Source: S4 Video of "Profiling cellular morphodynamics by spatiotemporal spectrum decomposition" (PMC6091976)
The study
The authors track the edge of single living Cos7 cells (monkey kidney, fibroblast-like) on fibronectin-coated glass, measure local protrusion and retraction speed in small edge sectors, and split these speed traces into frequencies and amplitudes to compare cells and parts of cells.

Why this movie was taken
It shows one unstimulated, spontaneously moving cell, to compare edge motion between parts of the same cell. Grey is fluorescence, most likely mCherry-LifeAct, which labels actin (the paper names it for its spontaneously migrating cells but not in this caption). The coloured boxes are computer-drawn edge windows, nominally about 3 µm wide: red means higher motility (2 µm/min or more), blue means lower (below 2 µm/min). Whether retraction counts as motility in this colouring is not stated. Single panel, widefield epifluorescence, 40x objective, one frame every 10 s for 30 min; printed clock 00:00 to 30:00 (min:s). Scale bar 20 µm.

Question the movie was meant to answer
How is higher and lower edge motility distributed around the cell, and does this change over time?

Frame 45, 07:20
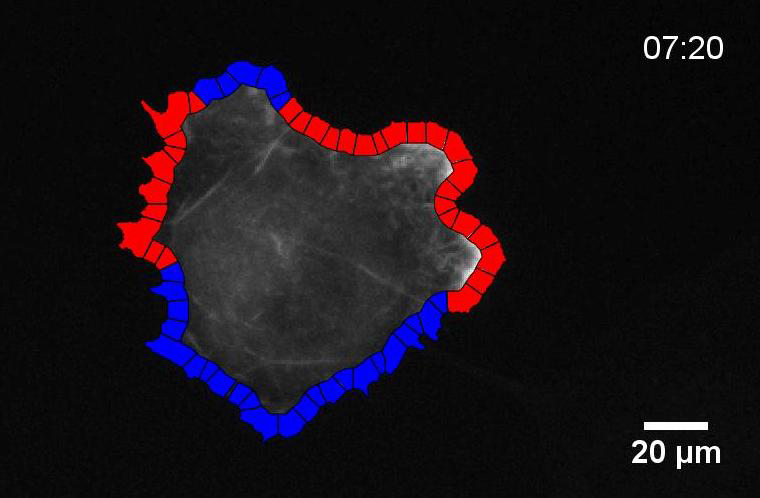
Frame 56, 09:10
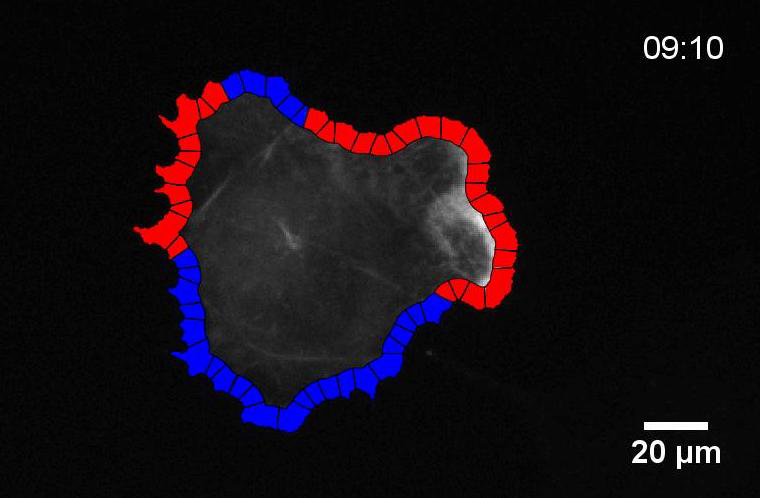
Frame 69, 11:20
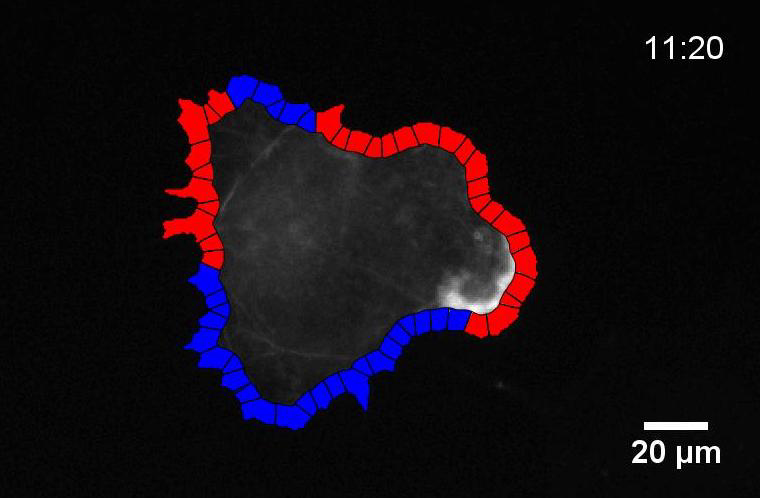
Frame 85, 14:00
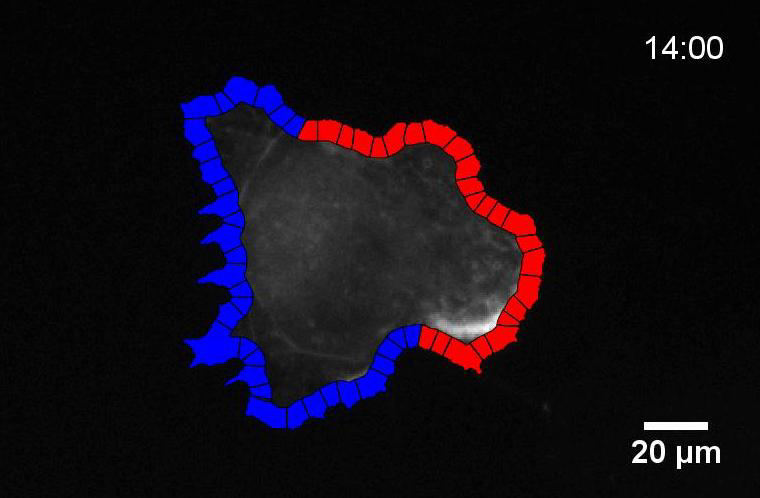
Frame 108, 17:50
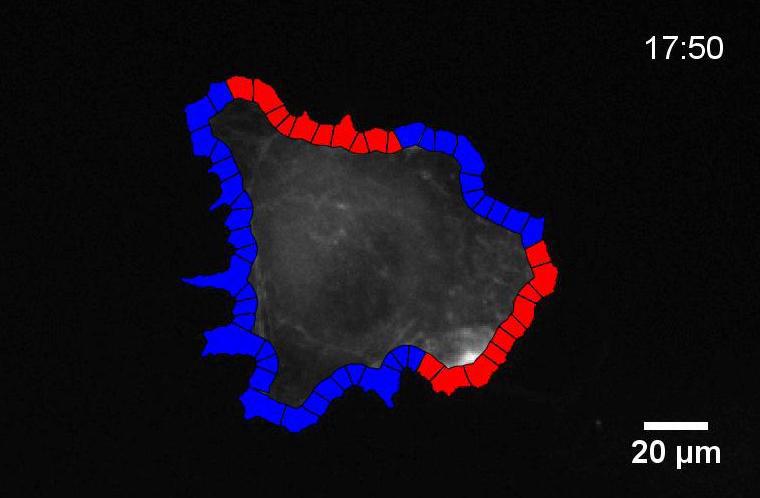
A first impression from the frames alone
A faint spot travels away from the cell, apparently along a thin fibre that the windows never include. Seen: from frame 1 a barely visible straight line runs outward from the margin just below the actin-rich lobe, in line with the spikes there. From about 09:10 a small faint spot lies on or near it. In successive sheets the spot sits progressively farther from the cell until about 18:00, roughly 55-65 µm away by eye. The steps look uneven, with a quick one between 10:10 and 11:20 and slow ones around 14:30-17:00. The notes do not mention it. Inference: the spot could be a membrane bead, vesicle or migrasome-like swelling carried along an old retraction fibre or nanotube, or material moving on a fibre that is still connected. It could also be debris drifting along a scratch or matrix strand. Sparse sheets cannot prove that it is one object, and the signal is close to noise.

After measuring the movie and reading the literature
Bright speck travels along a hidden neighbour's arm
In one movie, a single bright speck appears where the filmed cell meets the tip of a long arm of a nearly invisible neighbouring cell and runs about 66 µm along that arm toward the neighbour's body in nine minutes; whether it came from the filmed cell or was the neighbour's own cargo cannot be told.

What cannot be settled comes first: this is one event in one movie, the moment of release is hidden by opaque windows, there is no second colour, and no other movie opened can test it. Where the spot came from and what moved it are untested.

What is seen is clear. The first reader's spot is real. It is found in 56 of 56 frames from 55 to 110 (09:00-18:10), above background noise, and by eye for two frames more before the scale-bar label hides it. It travels about 66 µm net at a mean of 7.7 µm/min, with bursts near 0.4 µm/s and near-pauses; 0 of 55 steps go back more than 0.5 µm. The kymograph shows one unbroken track.

The line is not what it seemed. Averaging frames reveals a second, very dim cell at lower right; the line is its tapering arm, touching the filmed cell. Movie S1 shows the start of this arm without windows. So the spot is not heading into empty space along a relic: it moves from a cell-cell contact toward a neighbour's body.

The arm is still visible behind the spot, so the spot is not its retracting tip, though that test weakens in frames 74-85 where the path bends. A scratch is unlikely because the line shifts sideways by about 20 pixels. Cargo carried along a standing arm fits best. Its speed is above the 1-5 µm/min quoted for actin retrograde flow, which suggests motors without showing them.

Origin is open. In frames 53-54 the filmed cell's outline has a spike on the arm; in frame 55 the spike has gone and the spot lies there. This could be a fragment left behind. But an earlier spike in frame 43 released nothing that travelled, the outline may simply have included a spot already there, and the neighbour has other moving, dimmer specks. Its own returning vesicle is the likelier source. Entry into the neighbour's interior is not shown.

Figs 1, 2 and 4 and the S1-S2 Fig text do not mention arm or spot, nor do the passages read; S3-S6 Figs were not opened. One-way traffic along cell-cell connections is known (nearest, PMC3281129), as is tip-to-body transport. What remains new is a single Cos7 example, faster and burst-like.

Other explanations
1) Neighbour's own vesicle returning from the arm tip, about 60%. For: other specks move in the neighbour (trail near y 470; band-pass 5-9.2). Against: this spot is brighter (mostly 10-21) and no earlier tip-ward spot was seen. 2) Fragment of the filmed cell taken by the neighbour, by pinch-off or an open tube, about 33%. For: 1 of 1 appearance coincides with a spike of the filmed cell's outline on the arm in frames 53-54, gone in frame 55; the filmed cell's own lower margin also leaves specks of 10-19 outside the windows in frames 107-168. Against: an earlier spike in frame 43 left no travelling spot; the outline may have swallowed a spot already on the arm; windows hide the release. 3) Migrasome or bead on the filmed cell's own retraction fibre, below 5%: the line runs into the neighbour's body; an overlapping retraction fibre cannot be fully excluded. 4) Debris, scratch or matrix strand, below 3%: the line shifts sideways (y at x=500 from 367 to 388 over frames 1-62) and the spot follows it. 5) Arm tip snapping back, about 3%: arm remains behind. 6) Compression, display scaling or unrelated specks, below 1%: the display level changes between frames, but the kymograph track is unbroken.

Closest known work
Nearest opened (in passages): PMC3281129. Cargo, including GFP-Oct4 'gondolas', moves one way along connections 50 to over 300 µm long between deer stem cells at 0.7-2.5 µm/min. Same: one-way cargo along a thin cell-to-cell connection. Differs: slower and decelerating, away from the cell body in the Oct4 case, and transfer tested with indicator cells. PMC2518865 (opened in passages): virus particles move tip-to-body on actin protrusions at 2.2 µm/min, like retrograde flow. Same direction; differs in cargo and speed. PMC7693753 (opened in passages): actin-rich vesicles from cleaved filopodial tips, some phagocytosed; nearest to the pinch-off reading. Abstracts only: PMC6837525 and PMC8699393 (cell-projection pumping), PMC7956485 (trogocytosis), PMC11473597 (migrasomes). Left as new: one Cos7 example of a faster, burst-like run starting at a contact between two cells; not a new principle.

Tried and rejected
Stray noise, drift and scratch: rejected by tracking against background, the kymograph and the line's sideways shift. Retracting tip: rejected by arm contrast behind the spot. Measurements that went against or did not help: spot brightness relative to the filmed cell falls from about 19 to 11, either a real loss or display scaling and a moving reference patch; contrast ahead of the spot falls to 0.77 in frames 74-85; two of six line fits failed; the speck search gave 180 detections, 55 on the track and 125 off it, so specks are not unique to this track, though those in the neighbour are dimmer; the spike of frame 43 released nothing that travelled. Fate past the label: not recoverable.

